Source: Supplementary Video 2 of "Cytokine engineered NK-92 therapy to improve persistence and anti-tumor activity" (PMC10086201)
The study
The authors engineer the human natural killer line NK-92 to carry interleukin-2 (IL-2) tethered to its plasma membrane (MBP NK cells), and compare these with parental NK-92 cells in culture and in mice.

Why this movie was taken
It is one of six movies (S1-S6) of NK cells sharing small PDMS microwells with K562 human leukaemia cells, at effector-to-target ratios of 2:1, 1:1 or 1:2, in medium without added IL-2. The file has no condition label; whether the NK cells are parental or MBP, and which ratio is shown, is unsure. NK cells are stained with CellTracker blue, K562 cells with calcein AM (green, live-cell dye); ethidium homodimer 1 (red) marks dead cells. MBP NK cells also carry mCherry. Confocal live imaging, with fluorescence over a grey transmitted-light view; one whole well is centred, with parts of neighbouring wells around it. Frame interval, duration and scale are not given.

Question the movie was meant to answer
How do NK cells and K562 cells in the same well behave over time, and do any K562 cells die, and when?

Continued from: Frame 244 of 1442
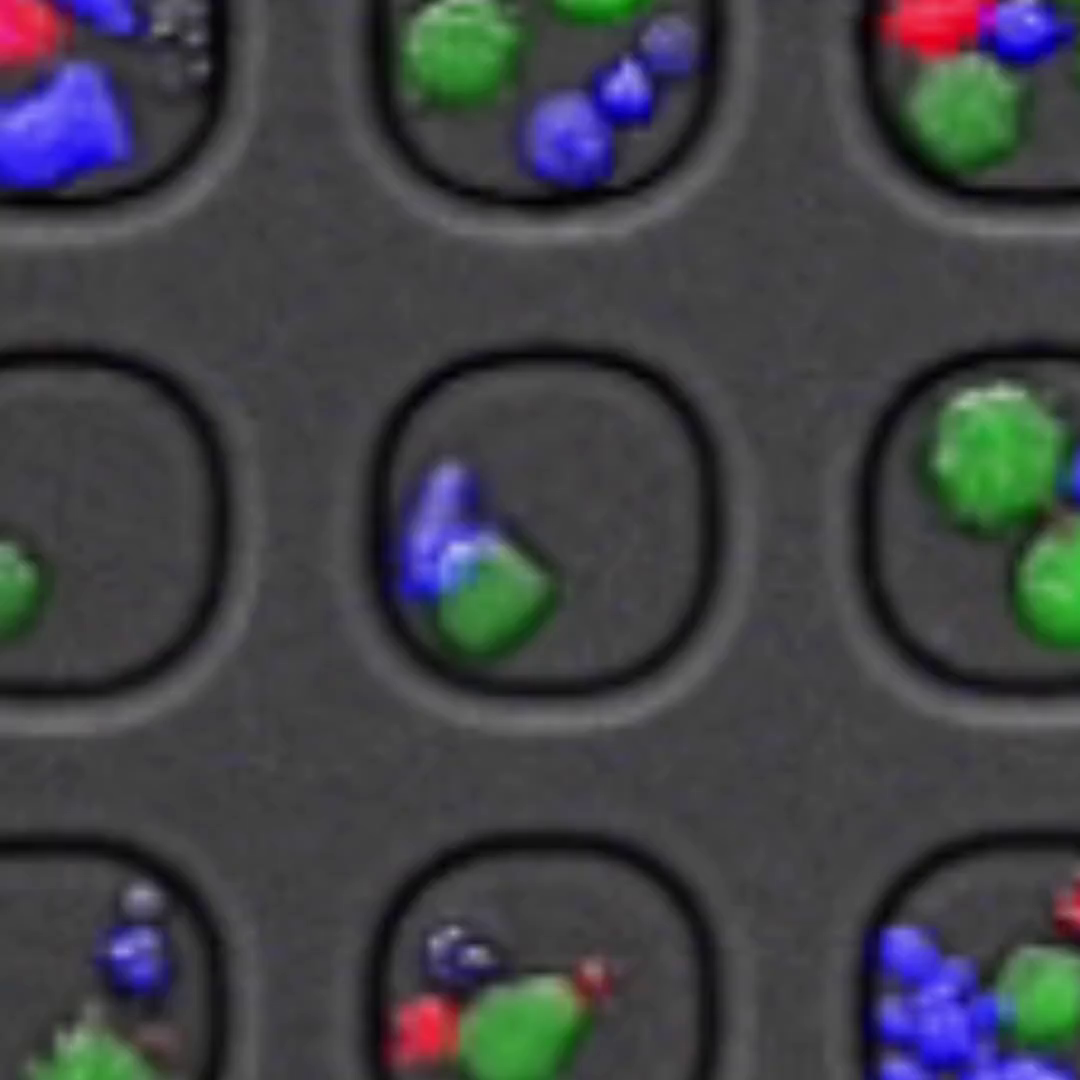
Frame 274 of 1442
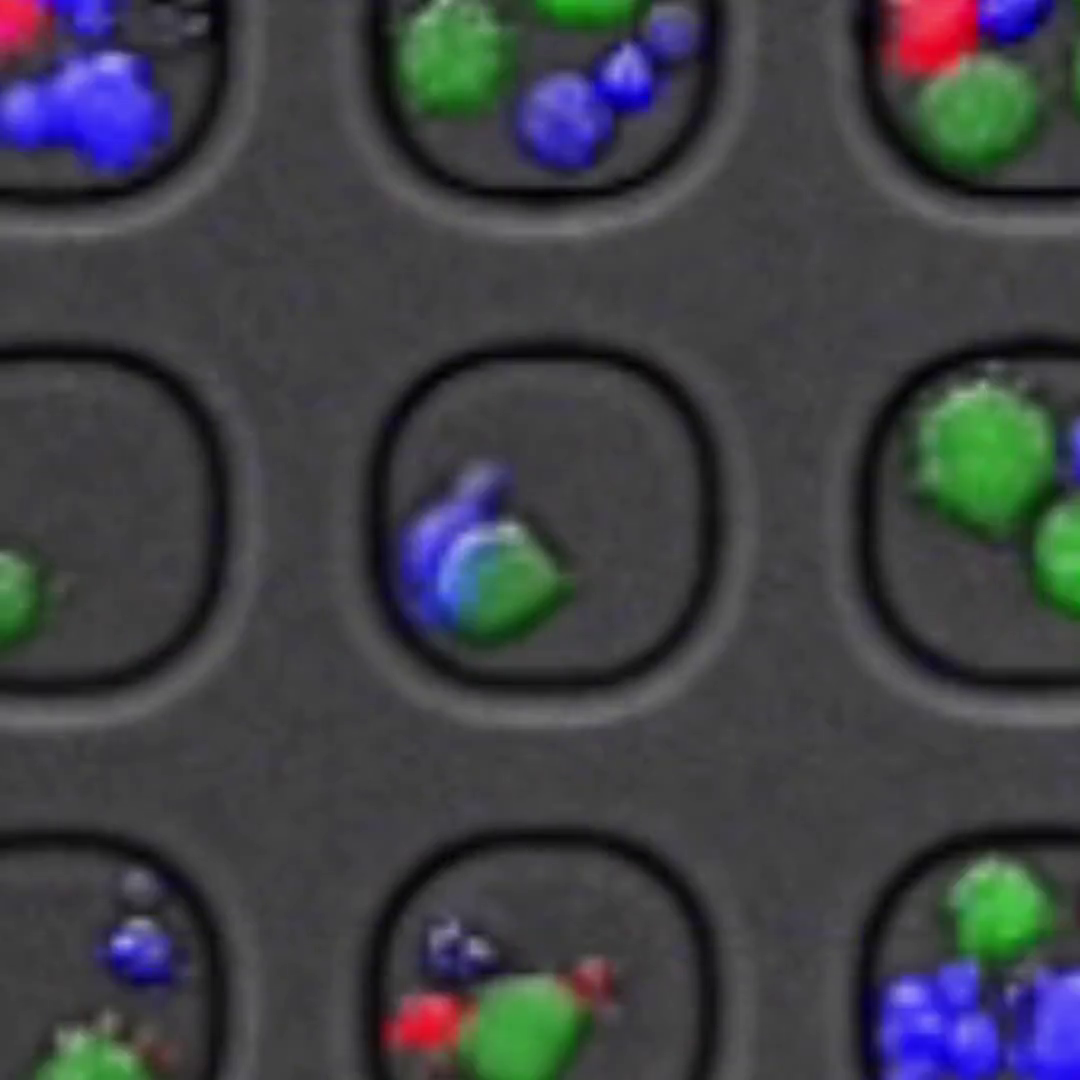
The NK-92 cell is re-engaging the K562 target after its retreat, rebuilding a broad contact. Its body, stretched along the well wall before, is now a crescent cupping the target's flank, and CellTracker overlaps roughly half of the K562 cell. A small, dim lobe on a narrow neck trails away from the contact, as a uropod would. Broad contact has now formed, shrunk and partly re-formed, which fits repeated actin-driven spreading and contraction around a persistent adhesion. Whether each cycle renews killing signals can't be seen.

The K562 cell has drawn its angular free side into a short point facing away from the NK cell. Squeezing, a local adhesion or an early surface protrusion could cause this; one point isn't apoptotic blebbing. Calcein stays in and ethidium out, so the membrane still holds.

In the crowded neighbouring well, the NK cluster has rearranged and a live, rounder K562 cell now sits between it and the wall. If it is the earlier angular cell, NK crawling probably pushed it there.

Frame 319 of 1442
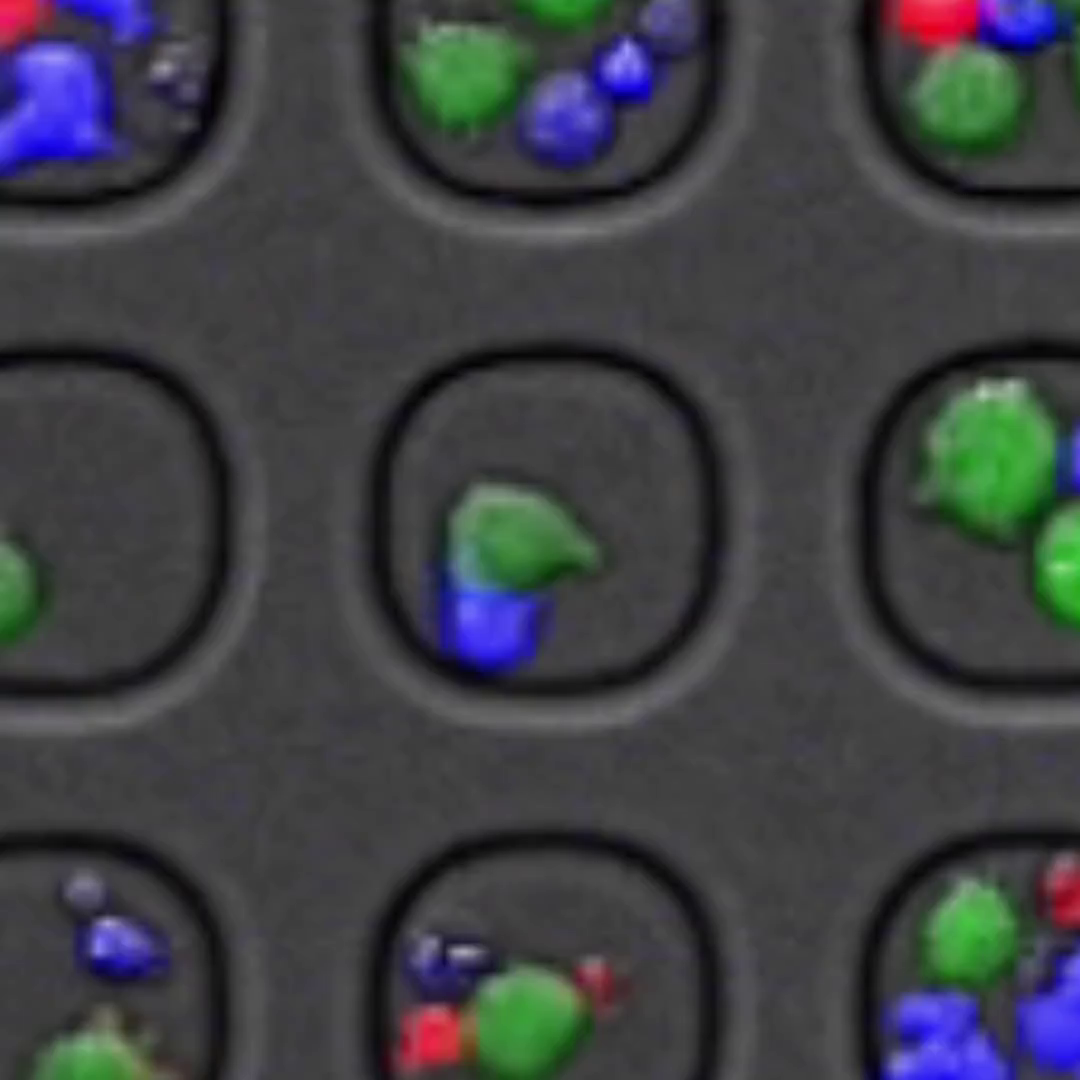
The NK-92 cell has drawn itself together and shifted its grip again. It retracts the trailing lobe and gathers into a compact body at the target's side, then moves round beneath it along the well wall. CellTracker overlap shrinks to a narrow strip on the K562 flank, so the re-spreading I described last time was short-lived. A contact held through such contraction fits persistent adhesion with a mobile, actomyosin-driven cell body, but doesn't reveal whether granules were released.

The K562 cell loses its free-side point and rounds up, then extends a longer, beak-like one as the NK cell repositions. This reversibility favours active protrusion or changing mechanical load over progressive damage. K562 cells in other wells also bear short surface projections, so such points need not signal attack. Calcein stays in and ethidium out, so the membrane still holds.

In the crowded neighbouring well, an ethidium-positive body is back in view at the edge. A dead body has lain at that edge on and off since the first frame, so this is most likely the same old corpse shifting, not a new death. The calcein-positive K562 cell there remains alive.

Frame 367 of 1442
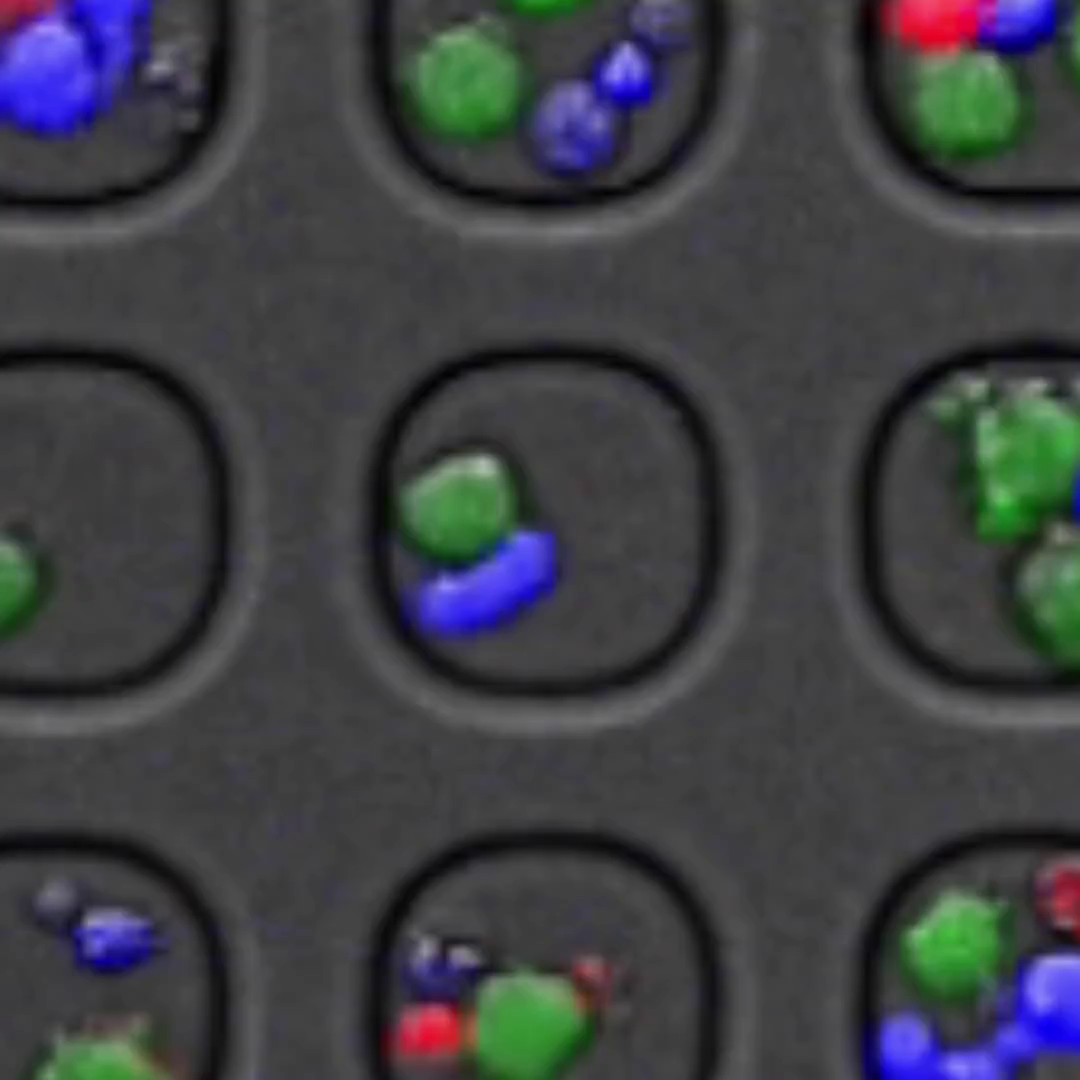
The clearest sign of target damage so far comes from the neighbouring well where two K562 cells sit beside an NK cell. One K562 cell first lengthens its surface spikes, then becomes angular and lobed, with small bodies at its edge. This looks like apoptotic blebbing and fragmentation, probably granzyme-driven, though spontaneous death or violent reshaping is possible. It keeps calcein and shows no ethidium, so membrane failure isn't shown. Its partner turns granular and much dimmer, which could be dye leakage or a focus change. I was too quick to dismiss surface projections: here they preceded breakdown, although a spiky K562 cell in another well has smoothed again.

In the central well, the NK-92 cell swings to the K562 flank, overlapping it broadly, then stretches into a bar beneath it with little dye overlap. Its hold has narrowed, perhaps through weakening adhesion, without clear detachment. The target withdraws its beak and rounds up with calcein in and ethidium out, so the beak was reversible.

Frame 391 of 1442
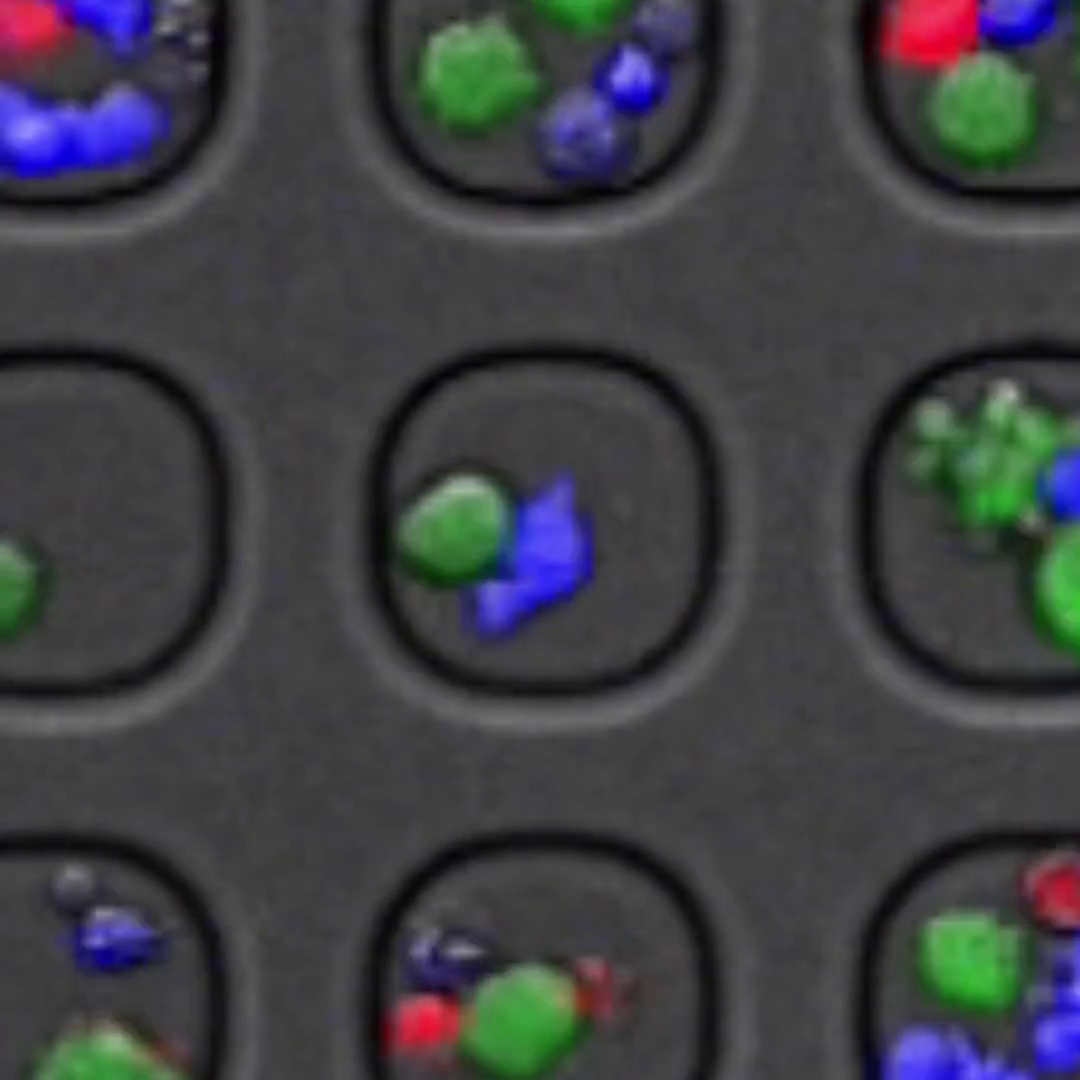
In the neighbouring well, the damaged K562 cell is now breaking up. Its lobed body has become a cluster of small rounded blebs that still hold calcein, with no ethidium visible. This strengthens my apoptosis reading: caspase-driven actomyosin contraction probably pinches off blebs while the membranes remain sealed, so calcein and ethidium lag behind the change in shape. An NK-92 cell lies against the cluster, which makes NK killing plausible, but spontaneous apoptosis isn't excluded. The K562 partner that I thought might be leaking dye now looks smooth and bright; lost calcein would not readily return, so focus or cover better explains its dimming, unless a different cell has moved into view.

In the central well, the NK-92 cell changes from a bar into a ragged body with pointed protrusions and moves from beneath the K562 target to its flank. This renewed hold weakens my suggestion of failing adhesion. The target stays smooth and oval, keeps calcein and excludes ethidium, so long contact alone has not visibly killed it.

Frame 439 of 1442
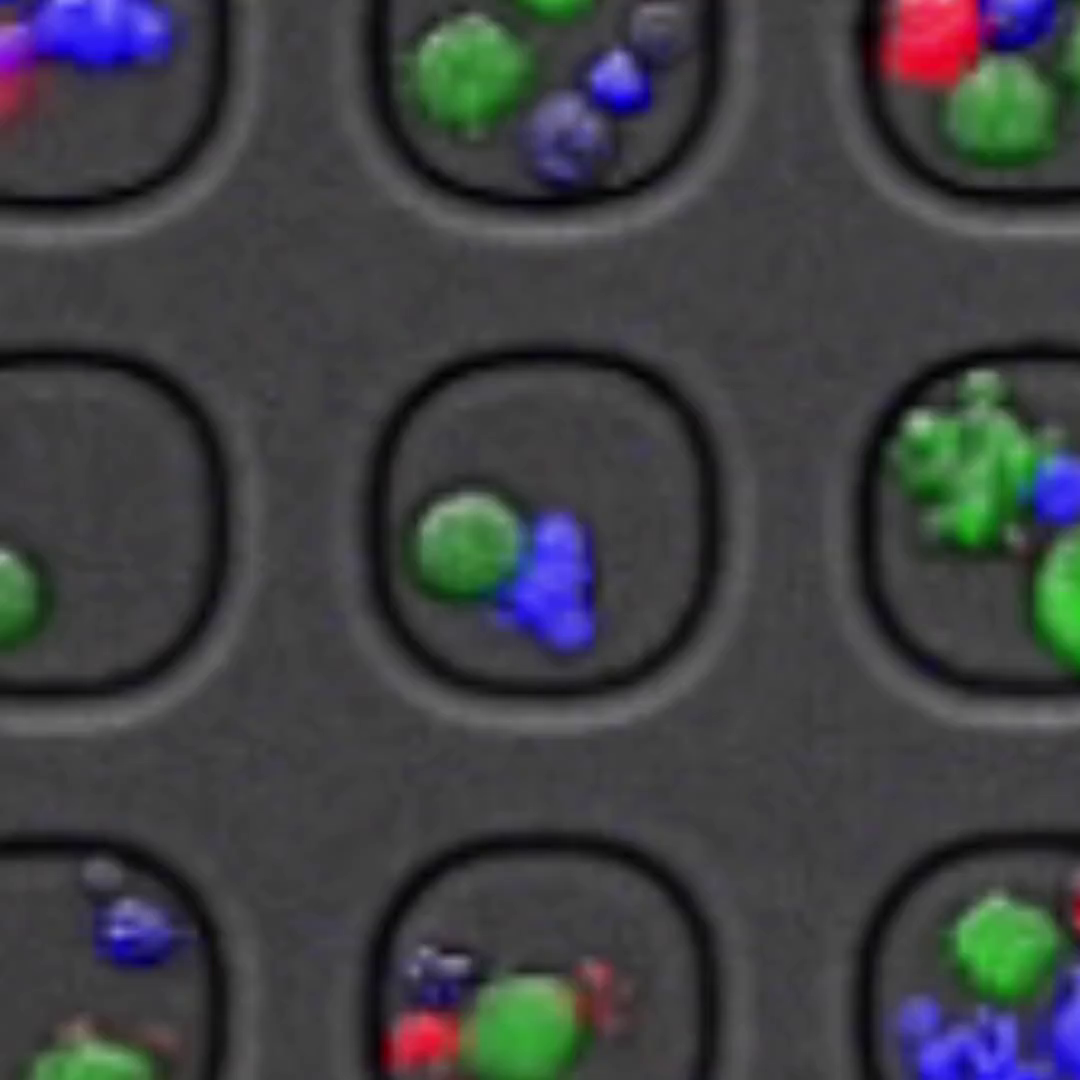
The NK-92 cell in the central well goes through another round of spreading and contraction without releasing its target. It first stretches along the K562 flank, sending a narrow tip past it, then pulls that tip in and gathers into a knobbly, compact body that touches the target over a smaller patch. This fits actin-driven extension followed by actomyosin contraction. The K562 cell changes from oval to nearly round, probably because the pull on it eases, though mitotic or early apoptotic rounding is possible. Calcein stays in and ethidium out.

The blebbed K562 cell next door rearranges its lobes but neither recovers a smooth outline nor admits obvious ethidium. That persistence favours apoptosis over brief reshaping, with membranes still largely sealed; its K562 partner stays smooth.

In another well, NK cells move off the wall, and CellTracker now coincides with red signal beside a corpse. Overlap is likeliest, as it proved earlier, but NK death or mCherry remains possible.

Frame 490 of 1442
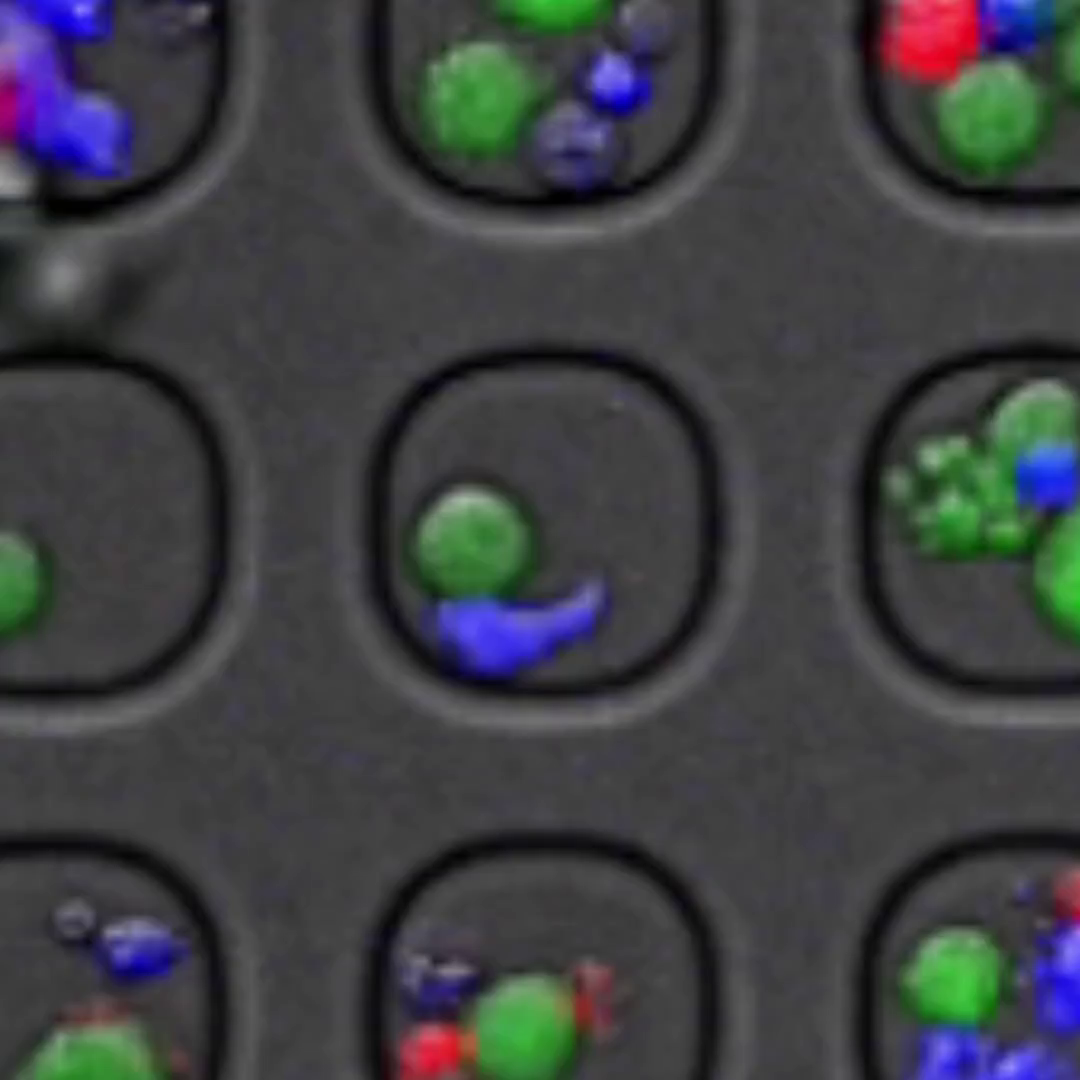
The NK-92 cell in the central well unfolds from its compact shape and slides from the K562 cell's flank to beneath it. It first tapers into a wedge, then ends with a thick body against the target and a slender tail trailing away. This polarised shape fits crawling with a uropod at the rear, so the earlier compaction was a reversible contraction. The K562 cell stays round, keeps calcein and excludes ethidium, so there is still no visible killing, and its roundness now outlasts a change in the NK cell's position. The unlabelled bodies that briefly cross this well are probably out-of-focus cells floating above it.

Next door, the blebbed K562 cell resolves into smaller, more distinct calcein-positive globules, supporting continued apoptotic fragmentation with sealed membranes. A larger, smooth calcein-positive body now lies beside the NK cell there; it could be a big lobe of the dying cell or another K562 cell previously hidden. In the crowded well, NK cells regroup around a K562 cell that remains alive.

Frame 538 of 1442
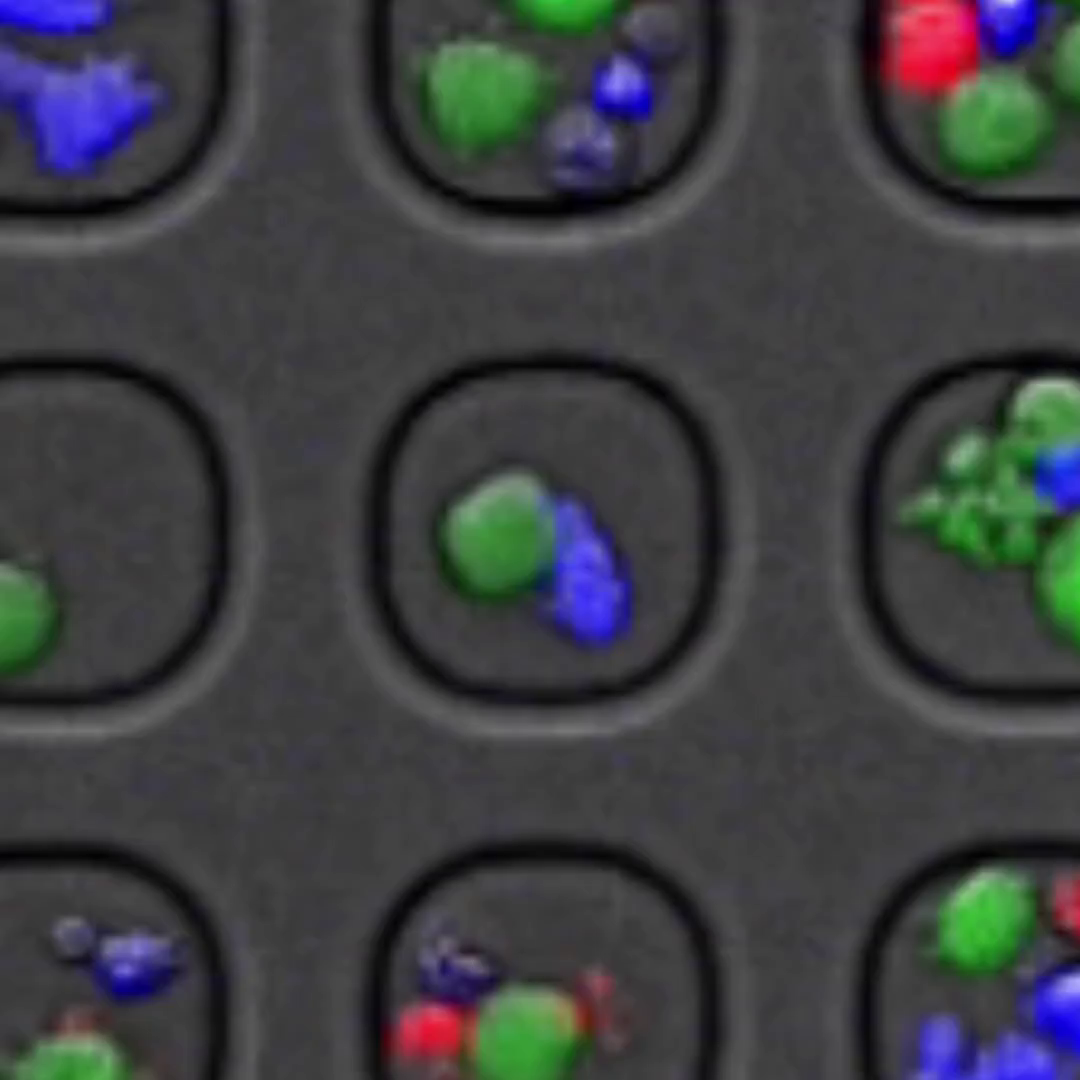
The NK-92 cell in the central well cradles the K562 target between two arms, then gathers into a ragged, elongated body along one flank, off the well wall. I called its slender extension a trailing uropod, but it bent up beside the target and the cell body moved to that side, so it was probably an exploratory, actin-driven protrusion. The K562 cell becomes egg-shaped while cradled, then rounder but slightly angular. This renewed deformation favours mechanical load over mitotic or apoptotic rounding. It still keeps calcein and excludes ethidium.

Next door, the blebbed K562 cell spreads into a looser cluster of calcein-positive globules without ethidium entry, consistent with continuing apoptotic fragmentation before membrane failure.

In the well where CellTracker had coincided with red signal, the NK cells now spread without it, which favours overlap with a corpse over NK death or mCherry. In the crowded well, the live K562 cell has moved away from the NK cluster, so contact there appears to have been broken without visible killing.

